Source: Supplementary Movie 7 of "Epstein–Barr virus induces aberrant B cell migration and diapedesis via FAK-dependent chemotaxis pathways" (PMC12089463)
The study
The authors infect human primary B cells with Epstein-Barr virus (EBV) in culture and study how the cells move and how they interact with endothelial layers, using time-lapse microscopy, transwell assays and flow chambers.

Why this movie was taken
It belongs to the flow-chamber assay. Human brain microvascular endothelial cells (HBMEC) are grown to confluence on a fibronectin-coated channel slide, and a suspension of EBV-infected B cells (1 million per ml) is pumped over them at 37 °C. The text cites the movie for endothelium stimulated with TNF-α, but its own legend does not mention TNF-α. The methods give a wall shear stress of 1.5 dynes/cm², raised to 3.0 after 10 min, and one image every 10 s for 15 min on a confocal microscope; whether this clip keeps that interval is not stated. Single greyscale panel; no fluorescent marker is mentioned. No clock, scale bar or labels are visible in the frames supplied, and flow direction is not stated.

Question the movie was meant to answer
How does an EBV-infected B cell behave at the surface of a brain endothelial layer under constant flow?

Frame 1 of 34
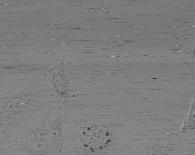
The system is a model of the brain's microvascular wall: a confluent sheet of HBMEC on fibronectin, with EBV-infected B cells pumped over it. The endothelium forms the barrier and can display adhesion molecules to passing cells. In leukocyte recruitment generally, selectins or VLA-4 slow a cell, chemokine signals activate its integrins, and LFA-1 and VLA-4 bind ICAM-1 and VCAM-1 firmly enough to resist shear; the cell may then crawl and cross. TNF-α raises these endothelial ligands, though whether this layer was stimulated is uncertain. EBV drives B cells into enlarged, activated blasts with raised LFA-1 and ICAM-1 (PMC5705804), so the test is whether such a cell can catch, hold and move on the endothelium against flow.

For now the endothelium appears quiet. The flat HBMEC give little contrast in this unlabelled view: an oval, probably a nucleus, lies in one cell, and a sharp line at one side probably marks a cell border. A rounded outline ringed by dark granules is ambiguous; it could be an endothelial nucleus with vesicles or lipid droplets around it, or a granular B cell already settled. No B cell can be confidently identified as attached. The fine parallel streaks could be fast cells cut into slivers by line scanning or scan noise, so one frame does not settle whether cells are passing.

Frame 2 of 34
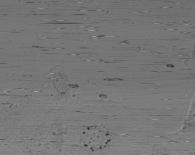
B cells are probably being carried over the endothelium now, with no visible sign that any has been captured. Several compact dark bodies have appeared above the HBMEC, one beside the oval nucleus and others elsewhere over the sheet, while nearly all the finer streaks have been replaced, so many of those are probably passing cells too. A cell moving while a confocal scans line by line is recorded as a flattened or stretched smear, so these shapes say little about real B-cell form. The taller, more cell-like ones may be slower cells near the wall, where flow is weakest and endothelial ligands come within reach, but one frame cannot show rolling or tethering.

The endothelium itself holds steady: the cell border stays put, and the granule-ringed outline keeps nearly the same granule pattern. That shows it is anchored against flow, but fits either a perinuclear region of an HBMEC or an already arrested cell.

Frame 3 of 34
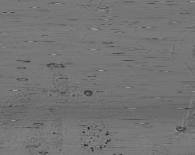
B cells are passing close to the endothelial surface, but none is shown to be captured yet. Just beyond the oval nucleus a compact, closed ring stands where the previous frame had no such cell, and a flatter one lies at the HBMEC border. Both are about as wide as a B cell but only two-thirds as tall, so they were still moving while they were recorded. They are probably travelling in the slow layer near the wall; nearby bodies are flattened further and are probably faster, farther from the surface.

Brief bonds, such as VLA-4 with VCAM-1, could be braking the two cells against shear, but drift near the wall would look the same. Only staying in place would show arrest, and one position does not show a preference for junctions.

The granule-ringed outline is unchanged and about three times wider than the compact ring. That makes a settled B cell less likely and favours a perinuclear region of an HBMEC.

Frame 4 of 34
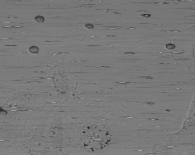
The two compact B cells seen just before did not stay: those beside the oval nucleus and at the HBMEC border are both gone, so neither had arrested. They were probably carried on by flow or let go after a brief contact, and the frames do not show which. The border is visible where the second cell sat, with no obvious gap.

More B cells are now passing near the surface. Five compact outlines, two of them nearly round, lie over stretches of endothelium that held none, while thin streaks show that other cells pass faster. At 1.5 dynes/cm², an unbound cell skimming the wall should travel at hundreds of micrometres per second. A round outline does not by itself prove slowing, because a cell moving along with the scan at about twice its speed would also look round. Brief VLA-4–VCAM-1 bonds remain possible, but the ligands are not visible and none of these cells can be called arrested.

Most outlines keep a cell's full width and lose only height, which suggests flow runs mainly across the scan lines; its sense is not known.

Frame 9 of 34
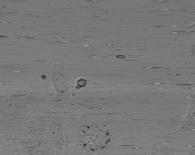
One B cell has now arrested on the endothelium just beyond the oval nucleus, the first convincing capture. It first appears near there with a knob on one side, then, if it is the same cell, moves about 1.2 diameters in one interval, the knob ending on the opposite side. That step could be a rolling turn or a brief release and recapture. Afterwards the cell only settles back by about 0.4 of a diameter through the last four frames, about 30 s if the 10 s interval applies. Only bonds that outlast shear could hold it, probably activated integrins (LFA-1 or VLA-4) on endothelial ICAM-1 or VCAM-1.

The arrested cell is not inert: it rounds up, then the knob emerges on the new side and becomes more distinct. This could be a uropod of a polarizing cell, a bleb or an attached fragment; crawling is not established.

The other compact B cells, as many as six or seven in one frame, disappear between frames, including one over the granule-ringed area, which fits an underlying HBMEC. Passing the surface is common here; arrest is the exception.

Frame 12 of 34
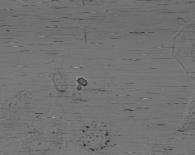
The arrested B cell keeps its grip and is now reshaping. Its body stays within about 0.2 of a diameter of the same spot on the HBMEC, extending the hold to about 60 s if the 10 s interval applies, so its adhesion is stable but it is not yet crawling.

The knob first draws out into a thin stalk, then ends as a rounded bulb joined by a narrow neck, while the body goes from round to angular and oblong. Its persistence on the same side through these changes makes a passing fragment less likely and favours part of the B cell itself. Actomyosin contraction probably pushes cytoplasm into it, as in an early uropod or a bleb; an adherent small body remains possible. The knob lies roughly along the probable axis of flow, so shear may help stretch it.

No second B cell arrests, and traffic close to the wall is thinning: only one or two compact cells appear in each of the first two new frames, including one near the held cell, and none is clear in the last. Fast streaks continue, so fewer slow cells are now available for capture. The supply or the flow may have changed, but the movie does not report which.

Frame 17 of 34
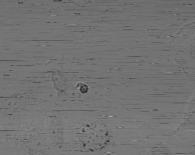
The arrested B cell has gone from holding to moving slowly while still bound to the endothelium. Its body shifts steadily in one direction, by about three-quarters of a diameter relative to the HBMEC below. Over five intervals (50 s at 10 s each), for a blast assumed to be 10-12 µm wide, that is roughly 10 µm/min, which is in the crawling range of lymphocytes and far below flow speed.

The knob goes from lying ahead of this movement, to beside it, to behind it. It first sweeps rearward by nearly 0.4 of a diameter while the body has scarcely started, then stays almost still as the body passes it. The early sweep argues against a fixed anchor from the start and fits a uropod being positioned at the new rear; the later standstill fits a rear adhesion holding while actin pushes the opposite side forward and integrin bonds turn over. A tether that shifted and caught again is also possible. The movement runs roughly along the probable flow axis, so shear could contribute.

The outline stays distinct, with no sign of crossing. Clear compact B cells no longer pass near the wall, although thin streaks continue, so the lack of a second capture says little about adhesiveness now.

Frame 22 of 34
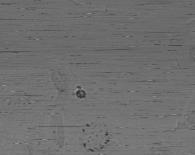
The attached B cell is crawling on but slowing, and now looks more like a polarized cell with a trailing rear. Its body moves about another two-thirds of a diameter across the HBMEC, mostly in the first two intervals, averaging about 7-9 µm/min on the earlier size and timing assumptions. It also swings until the knob lies almost directly behind it.

The knob, nearly stationary as the body passed it, now follows by roughly a quarter of a diameter while keeping a similar distance from the body. This weakens the idea of separate debris stuck to the endothelium and favours a uropod or tether pulled along as rear adhesions release, probably by actomyosin contraction while integrins rebind at the front. Passive swinging on a yielding tether remains possible: the knob lies roughly along the probable flow axis, but whether that is upstream or downstream is unknown.

The cell's rounded outline stays sharp, so nothing indicates flattening or crossing. Only thin, fast streaks pass, with no clear compact cell near the wall, so no second capture is being tested.

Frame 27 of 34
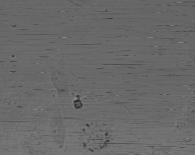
The attached B cell is now migrating across the endothelium as a unit, with the knob trailing like a uropod. Its body covers slightly more than one diameter relative to the fixed HBMEC granules, in nearly even steps. On the earlier size and timing assumptions that is about 13-16 µm/min, so the slowing I noted was only temporary.

The knob travels almost as far as the body, staying behind it at a similar or slightly greater distance. This argues strongly against swinging around a fixed tether, and a knob that stays at the rear means the cell is not turning over as it would in rolling. Sustained, nearly straight movement instead favours crawling: actin probably extends the front, new integrin bonds form there, and actomyosin contraction retracts the rear. The path follows the probable flow axis in an unknown sense. Shear-driven dragging therefore remains possible, as does crawling upstream, which marginal zone B cells do on ICAM-1 (PMC5741619); no leading protrusion is resolved.

The body becomes somewhat more angular but keeps its sharp outline, with no sign of crossing. No other B cell is seen near enough to the wall to bind.

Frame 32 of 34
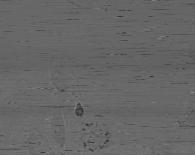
The crawling B cell is drawing its rear in, turning from a body with a necked knob into a teardrop. Its body advances about 0.8 of a diameter toward the granule-ringed part of the HBMEC. That is roughly 10 µm/min on the earlier size and timing assumptions; it keeps going through the first four intervals, then almost stops in the fifth. The trailing knob keeps coming and closes on the body, while the narrow neck broadens into a continuous taper.

This continuity makes an attached fragment unlikely and strengthens the reading of a uropod. Actomyosin contraction is probably pulling in the rear as its adhesions release, while integrin bonds under the body keep holding against shear. In migrating T cells, blocking ROCK often leaves a long rear tail stuck behind (PMC2808253), which shows how such a rear depends on contraction. The pause fits uneven bond turnover, and is less easily explained by steady dragging, though shear could still contribute.

The outline remains sharp, with no progressive fading or flattening to suggest crossing. No other B cell is seen close to the wall.

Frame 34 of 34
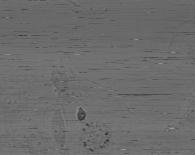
The bound B cell is still crawling when the movie ends. Its body moves nearly half a diameter across the HBMEC in two similar steps, roughly 15 µm/min on the earlier size and timing assumptions, so the near-stop I noted last time was again a pause. The tapered rear follows by almost the same distance and the cell's length barely changes. This fits front extension matched by actomyosin-driven rear retraction, while new integrin bonds replace those released.

The front is now within about half a diameter of the granules around the probable HBMEC nucleus, and the last step turns slightly toward them. The outline stays sharp, with a brighter rim around the tail, so nothing shows the cell passing beneath the endothelium.

Across the movie, one B cell arrests, polarizes and travels roughly three to four diameters under flow without visibly crossing. The other compact cells all passed early, each gone by the next frame, and no clear ones appeared after the cell began to crawl. Shear-driven dragging, the sense of flow and the adhesion molecules involved remain unresolved, and one cell cannot establish how often this happens.

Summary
This system models a brain microvessel wall: a confluent HBMEC sheet offers adhesion sites to EBV-infected B cells carried past by flow. In leukocytes generally, brief bonds slow the cell, then activated integrins hold it. Times assume 10 s per frame, so the movie spans about 5.5 min. Early on, compact B cells near the endothelium disappear between frames (frame 4, 30 s), and none is clear from frame 12 (110 s) onward, although fast streaks continue. By frame 9 (80 s) one B cell has arrested near a probable HBMEC nucleus, and it holds for about 60 s, until frame 12, while its knob draws out. It then crosses the endothelium at roughly 7–16 µm/min, assuming a 10–12 µm cell, with pauses. The knob sweeps to the rear, lies almost directly behind by frame 22 (210 s), travels with the body by frame 27 (260 s), then merges into a tapered rear by frame 32 (310 s). The cell is still bound at frame 34 (330 s), three to four diameters from its arrest site. Probably actin extends its front, actomyosin retracts its rear, and integrin bonds turn over between them.

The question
An EBV-infected B cell can arrest on brain endothelium under flow, polarize and travel slowly while staying bound. The movie answers the question partly. Arrest is clear in frames 9–12; bound movement is clear in frames 12–34, with the trailing rear best seen in frames 27 and 34. The movie's own legend calls the cell rolling. One early step, before it settles (frames 5–6), could be a rolling turn, but afterwards the knob stays at the rear and the pace is micrometres per minute, which fits crawling better. Active crawling is likely but not proven: flattened passing cells suggest that the path runs along the flow axis, but not whether upstream or downstream, so shear could drag the cell. No crossing is visible. Only one cell does this, and there is no uninfected or unstimulated comparison, so neither frequency nor the effects of EBV and TNF-α can be judged. The molecules involved are not visible.

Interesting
First, the trailing knob appears to become a uropod: it sweeps to the rear just before the body sets off, then follows and merges into a tapered rear. Adhesion may therefore precede stable polarity. I am moderately confident; a bleb or tether could contribute. Live imaging of F-actin, myosin and CD44 or ICAM-3, with ROCK inhibition, would test this.

Second, the start of crawling roughly coincides with the loss of slow, compact cells near the wall. A change in flow or cell supply could explain that loss, and higher shear could have triggered or driven the movement; coincidence is equally possible. I have low confidence, because the movie carries no record of the pump. Logging shear and cell input, with deliberate steps in each, would test it.

Third, the cell moves along the probable flow axis toward the granule-ringed, probably perinuclear, region of an HBMEC. Marginal zone B cells crawl upstream on ICAM-1 but adhere or move downstream on VCAM-1 (PMC5741619), so the direction could hint at the integrin in use; ligand patches or chance are also possible. Known flow direction, flow reversal, LFA-1 or VLA-4 blockade and many tracked cells would separate these and distinguish crawling from dragging.

